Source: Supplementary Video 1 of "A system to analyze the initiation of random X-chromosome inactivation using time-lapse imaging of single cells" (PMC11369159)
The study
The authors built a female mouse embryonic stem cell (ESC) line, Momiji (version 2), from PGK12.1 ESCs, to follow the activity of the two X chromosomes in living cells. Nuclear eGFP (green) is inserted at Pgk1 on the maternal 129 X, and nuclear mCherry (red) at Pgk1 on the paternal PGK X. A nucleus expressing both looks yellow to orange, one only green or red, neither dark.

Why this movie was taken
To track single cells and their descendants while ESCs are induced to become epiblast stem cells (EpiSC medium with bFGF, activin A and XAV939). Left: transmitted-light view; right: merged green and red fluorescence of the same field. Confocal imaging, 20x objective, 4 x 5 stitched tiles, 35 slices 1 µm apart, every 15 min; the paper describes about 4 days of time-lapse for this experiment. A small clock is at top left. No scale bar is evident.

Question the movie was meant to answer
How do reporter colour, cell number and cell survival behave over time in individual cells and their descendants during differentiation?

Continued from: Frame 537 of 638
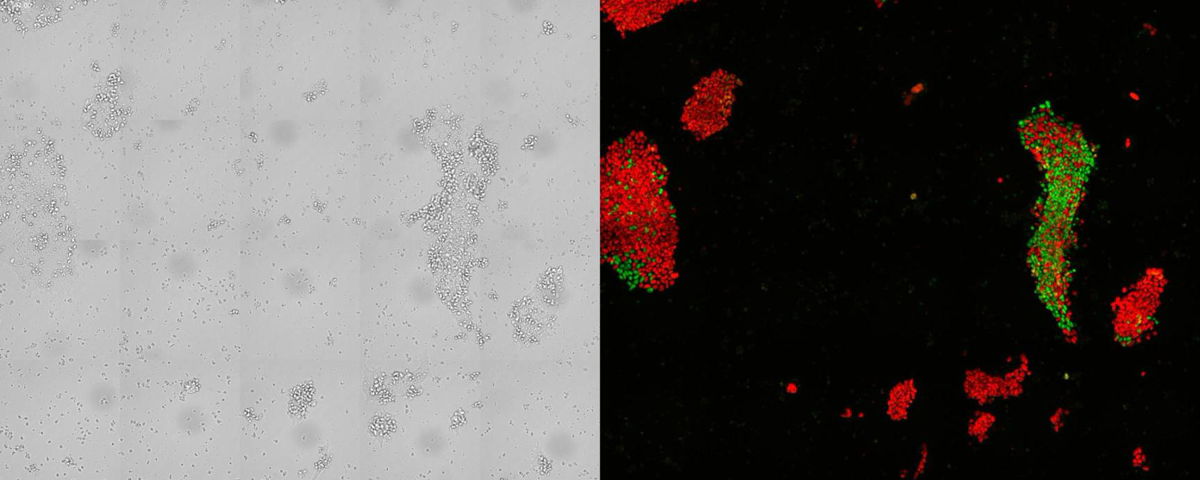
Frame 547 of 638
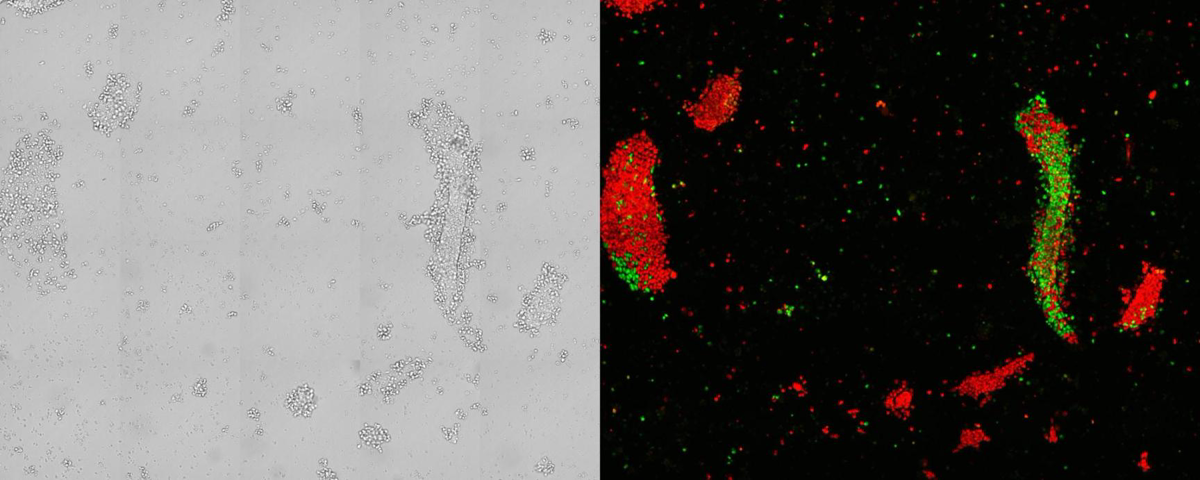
Loose cells have resettled across the dish in a sudden wave, while the established colonies draw in, so one disturbance, probably a medium change, likely caused both. The scattered nuclei appear within about an hour, at roughly 135-136 h, far too quickly for division. Most then keep their positions, suggesting that they have settled, although firm attachment is not shown. Most clear ones carry eGFP or mCherry alone, as expected of cells shed from resolved colonies here or elsewhere in the dish, but a few small clumps show both signals, from double-positive cells or closely packed neighbours.

Over the same window, the left colony's free edge retracts and its eGFP cells crowd together, reversing their earlier loosening. The central band and lower-right colony narrow, and the mCherry groups below become slimmer or smaller. Cortical contraction could explain this, with some loss of edge cells. Two isolated double-positive cells are no longer evident, whereas colony reporter states barely change.

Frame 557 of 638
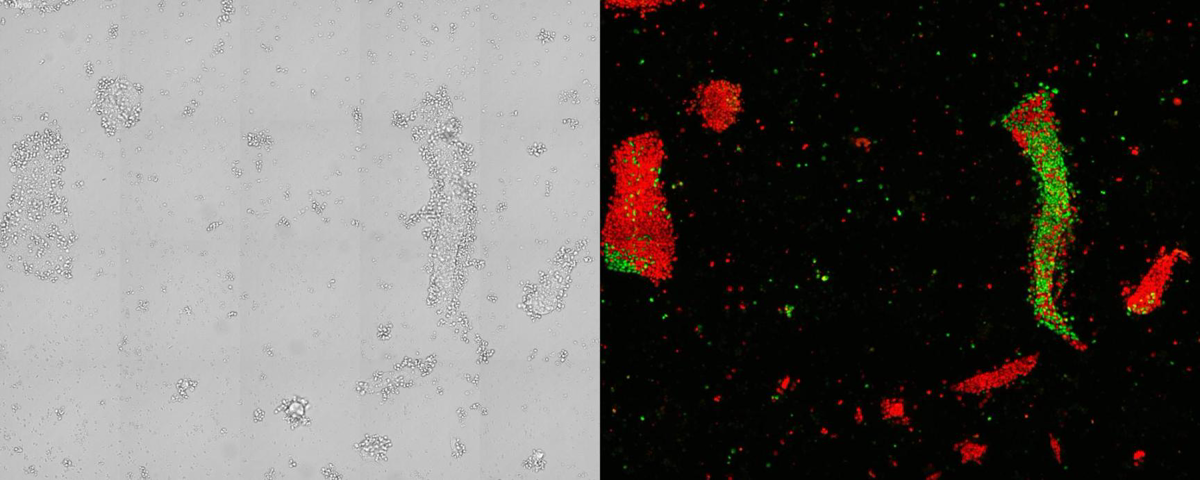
The colonies are reshaping again after the disturbance, some extending and others compacting, so the general drawing-in was short-lived. Over about 2.5 h, the lower-right colony sends out a narrow arm of mCherry cells, while its eGFP minority stays at the opposite margin. The central band extends its thin, mCherry-led lower tip and widens at the top, where mCherry-rich cells push out a corner. The left colony narrows at its waist as its lower edge flattens, and its crowded eGFP cells spread along that edge. Edge-cell migration against cortical tension and cell-cell adhesion could explain these shapes.

The mCherry-dominant group above the left colony steadily rounds up, drawing in most of a trailing fringe. A small mCherry group near the bottom compacts and becomes refractile, probably by mounding, since no clear fragmentation is visible.

Most scattered cells hold position without clear division, supporting settlement. Reporter identities barely change, including the isolated double-positive pair beside the left colony.

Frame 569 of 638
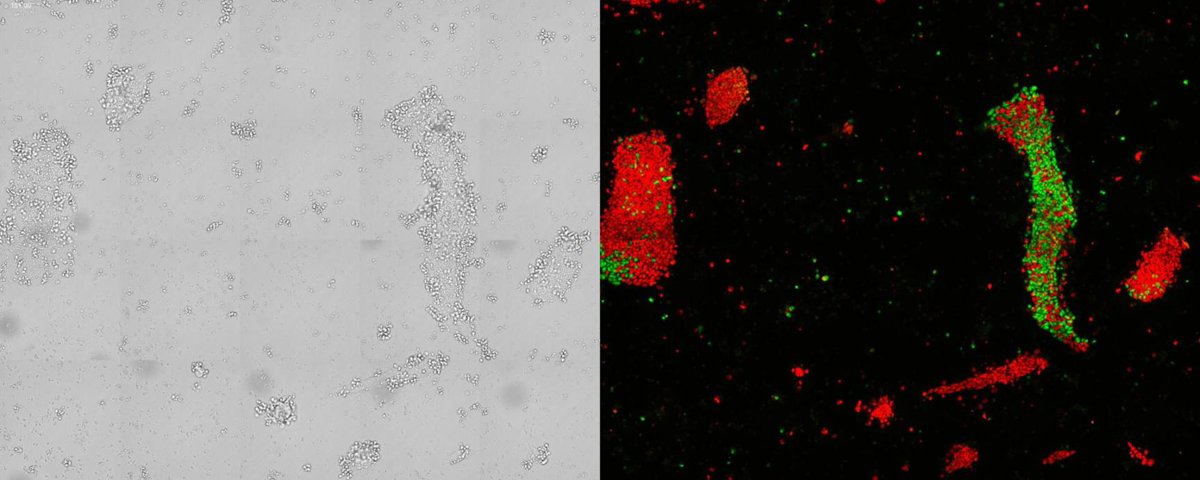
The colonies are now mostly relaxing and spreading, so the arm and waist seen earlier were passing shapes rather than lasting directions of growth. Over about 3 h, the lower-right colony gradually takes back its mCherry arm and becomes a broader wedge, while its eGFP minority stays near the opposite margin. The left colony fills out its waist. The central band widens along its lower half and its mCherry-led tip becomes shorter and blunter, yet its upper corner extends outward, led by a few eGFP cells. Redistribution, probably through edge migration and cells flattening or exchanging neighbours, explains this better than division, since the interval is a fraction of a cycle.

Other mCherry groups diverge. The one below the central band draws out into a long, thin trail, the one above the left colony becomes oval, and the small refractile mound flattens, which supports mounding rather than death.

Scattered cells thin somewhat and the double-positive clumps dim, suggesting loss or poor health. Colony reporter states hold.

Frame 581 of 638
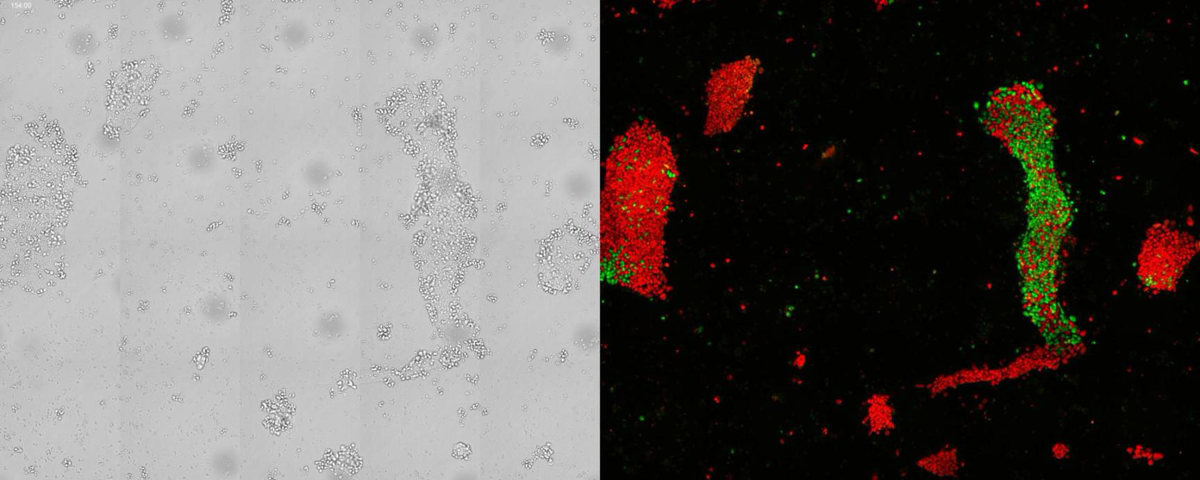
The mCherry-only trail has joined the lower tip of the central colony, so the cultures are still fusing by edge contact and cell-cell adhesion. The trail's near end advances over about the first 1.5 h while the band's mCherry-led tip stays close by. The two touch about halfway through the interval, and the junction then fills into a continuous bend. The band's eGFP cells now abut the trail without obviously entering it, so the tissues are connected but not mixed. From here on, mCherry cells around this tip cannot be assigned to one lineage by position.

At its other end, the band draws its extended corner into a rounder head, so that outgrowth was also temporary. The lower-right colony broadens and rounds, keeping its eGFP minority at the lower margin. The mCherry group above the left colony becomes angular, while a small elongated group near the bottom contracts into a refractile ball, probably by mounding.

A bright double-positive clump among the scattered cells fades or is lost, which fits poor survival. Reporter identities in the colonies hold.

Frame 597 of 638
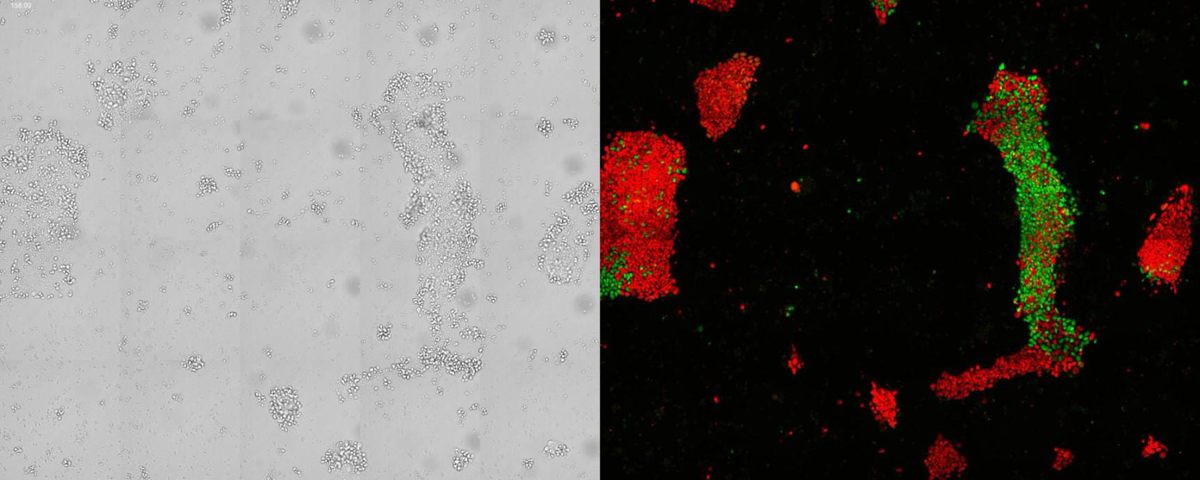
The junction between the central band and the mCherry-only trail is becoming a continuous, broader tissue, but the two populations still hardly mix. Over about 4 h the trail thickens while its free end stays almost fixed. The band's eGFP cells push out beside the contact with some mCherry neighbours, forming a foot, and few if any enter the trail. Local rearrangement probably explains this better than division, as the interval is under half a cycle. At the other end, mCherry-rich cells gradually pull the rounded head into corners, consistent with edge migration.

The lower-right colony narrows and again extends an mCherry lobe from its upper end, leaving its eGFP minority at the opposite margin.

The elongated double-positive group between the left and central colonies drifts steadily and contracts into a bright, compact body. It has probably rounded up while migrating, though early death is possible; no division is evident. Scattered cells continue to thin out, supporting poor survival or detachment, while reporter identities in the colonies hold.

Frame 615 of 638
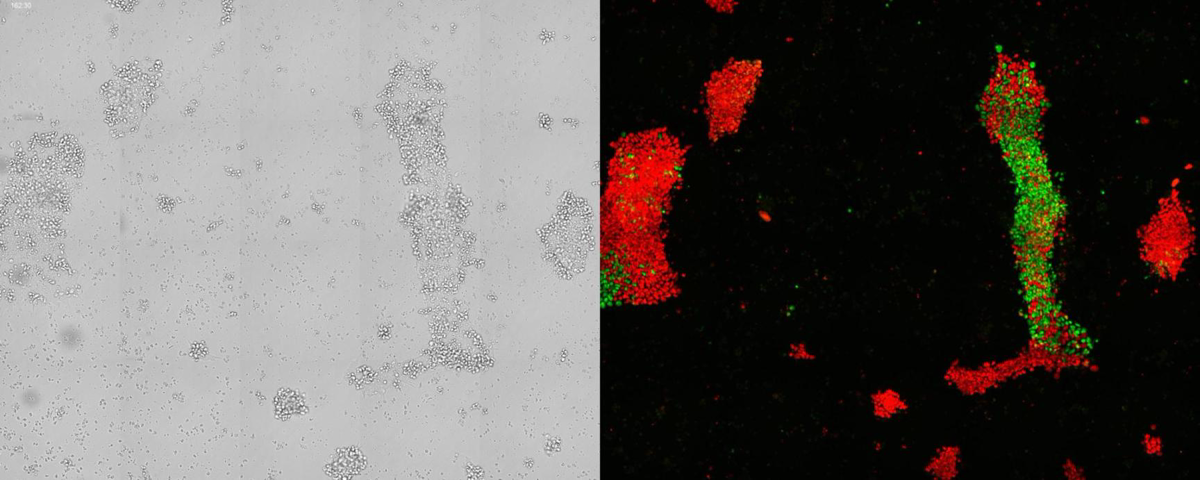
The elongated double-positive group has survived its rounding: over about 4.5 h it keeps drifting toward the left colony and stretches out again, so migration with changing shape now fits better than the early death I considered. It still does not clearly grow.

Colony edges continue to remodel, probably through cortical tension, adhesion and edge migration. The left colony gradually draws in its free side to form a waist, while its eGFP patch stays in the lower corner. The central band slims, its mCherry-rich head withdraws a side corner, and eGFP cells lead at the top. At its foot, mCherry cells now reach beneath and beyond the eGFP cells, while the trail's free end shortens and thickens. The two populations overlap more there, but mix little. The lower-right colony's lobe narrows and appears to shed a few mCherry cells, and its eGFP minority becomes less evident.

Late on, many tiny unlabelled particles accumulate, probably dead-cell debris, although contamination is possible. Most reporter identities hold.

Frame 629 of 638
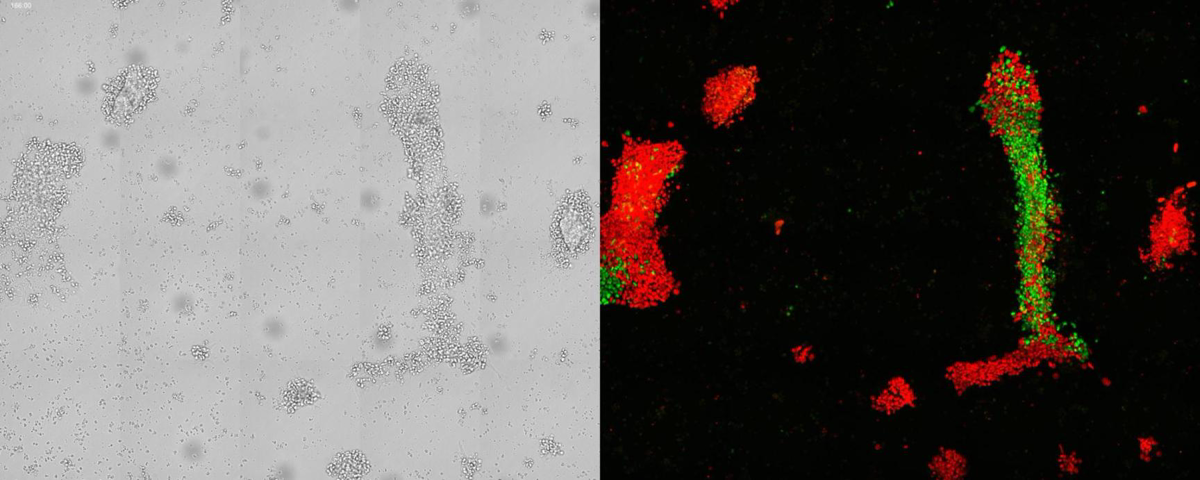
The colonies are mainly drawing in, probably because cortical tension and cell-cell adhesion outweigh edge spreading. Over about 3.5 h, the mCherry groups above the left colony and at lower right become compact and develop smooth, refractile centres, which suggests doming into several layers. The lower-right colony also loosens at its lower margin, where a fringe of mCherry cells and a few eGFP cells emerges, so its minority has not vanished. At its top, one bright cell stays detached while others still trail from the edge.

The central band narrows and straightens and the eGFP cells at its foot shrink into a smaller spur, still barely entering the mCherry trail. The left colony's waist deepens.

The small double-positive group reverses its drift, moving away from the left colony as it turns and shortens. It ends smaller and apparently in two parts, so division, separation or fragmentation are all possible. Reporter identities in the colonies hold. Blurred unlabelled bodies in transmitted light are out of focus and cannot be counted as new cells.

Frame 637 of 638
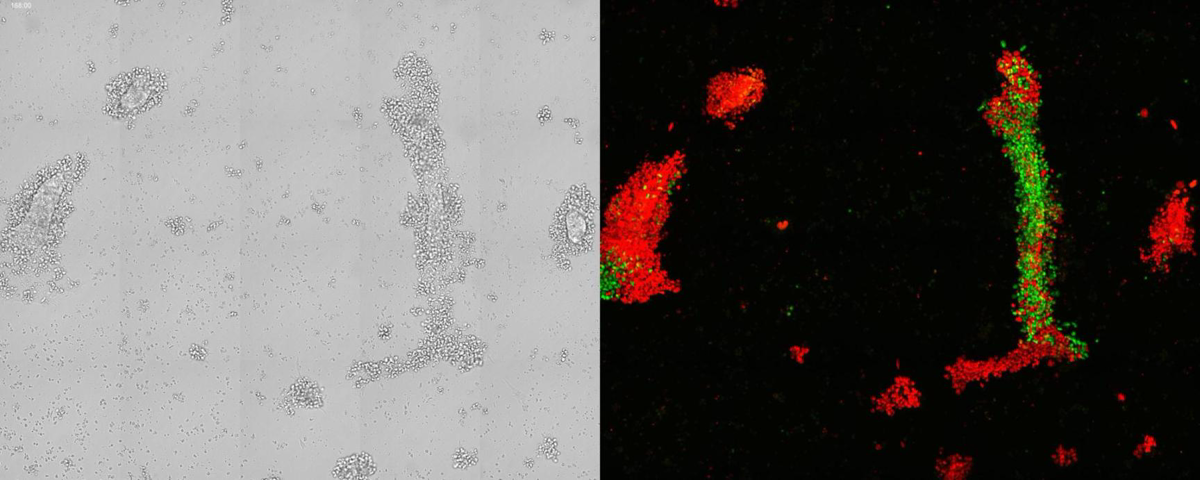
The left colony is pulling itself into a steeper, narrower mass, probably because cortical tension is overcoming its hold on the substrate. Its upper outer corner holds for the first half hour, then withdraws abruptly within the next, taking about an eighth of the colony's area with it and leaving a pointed mCherry lobe. A smooth, refractile centre then develops more slowly, suggesting the doming already seen in two neighbouring colonies. Its eGFP patch stays in the lower corner.

In the head of the central band, a gap opens among the mCherry-rich cells and then breaks through the margin, leaving a hooked tip with eGFP cells at its end. Cells pulling apart fits this better than death, as no fragmentation is evident. The foot and trail barely change and remain largely unmixed.

The double-positive group draws back into one compact, two-lobed body, making fragmentation less likely, but still shows no growth. Both single-reporter states persist to the end, consistent with inherited X choice, although X loss cannot be excluded.

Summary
These female ESCs start with both X chromosomes active. As they leave naive pluripotency, one X is probably silenced through Xist, and that state is inherited; in other work, epiblast stem cell conditions efficiently induce random X inactivation (PMC4278889). Times are elapsed hours; the on-screen clock starts at 09:00 and ends at 168:00, so it reads 9 h later.

At 0 h, about twenty nuclei, nearly all double-positive, lay sparsely. Some founders died, while others cycled roughly every 10-12 h, giving about 155 nuclei by 40 h, some twenty of them newly settled. Reporter balance began diverging at about 30-40 h, and single-reporter clusters were clear by 60 h. Many groups rounded and moved, then flattened into cohesive colonies within half an hour at about 87 h, when double-positive cells were also lost. Half of the central colony stayed largely double-positive at 100 h and was still only partly resolved at 114 h, so silencing or protein decay was not synchronous.

Afterwards colonies expanded, fused and repeatedly changed shape, probably through adhesion and contractility, and drew in over the last 9-10 h. Scattered cells appeared or were exchanged suddenly at about 40, 64, 87, 114 and 135-136 h. This roughly daily rhythm suggests medium changes. Both single-reporter states persisted to 159 h.

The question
The movie answers this partly. Reporter behaviour is clearest at the population level: double-positive cells (frame 1) begin to diverge by frame 161, form single-reporter clusters by frame 241, and are largely resolved in most colonies by frames 401-457, with a mixed remainder in the central one. Both states then persist to frame 637. This fits inherited X choice, but reporters lag behind silencing, and loss of an X, long known in inbred female ESCs (PMC11467062), cannot be excluded.

Cell number rises early in surviving clones (frames 1-161), with uneven survival: some founders fade or fragment, some groups make no net gain, and later double-positive cells dwindle.

Individual descent is traceable only early, by eye. Crowding, repeated resettlement, entry from outside the field and fusion then obscure ancestry, so per-lineage timing and death rates need the original z-stacks and tracking.

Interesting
1. mCherry-only cells come to dominate most colonies, meaning the PGK X stays active. Biased choice would fit, because a 129 strain carries the weakest known Xce allele and the X with the stronger allele tends to stay active (PMC3789830), though this line's PGK allele was not checked. Loss of the 129 X, faster growth or a few lucky founders, some entering from outside the field, could also explain it. The predominance is clear; its cause is uncertain. Test it with replicate fields, a reporter-swapped line, and X-chromosome and Xist RNA FISH.

2. Double-positive cells that persist after neighbours resolve show little growth. One mCherry-leaning group, followable for about 72 h to the end, shrinks from about five nuclei to one or two. Failure to silence may impair fitness, or poor differentiation or attachment may delay both; double X dosage is known to delay differentiation (PMC8051100). Confidence is moderate to low, since some detach or leave view. Test by sorting late double-positive cells, measuring division and death, and checking Xist and differentiation markers, with and without Xist deletion.

3. Colonies move, fuse and reshape, yet the central band and mCherry trail stay largely unmixed for about 15 h after contact (frame 637). Cohesion may limit exchange, or mixing may simply be slow. I am confident of the fusion, less so of the mechanism. Test by fusing differently labelled colonies of the same X state, with and without E-cadherin or myosin inhibition.

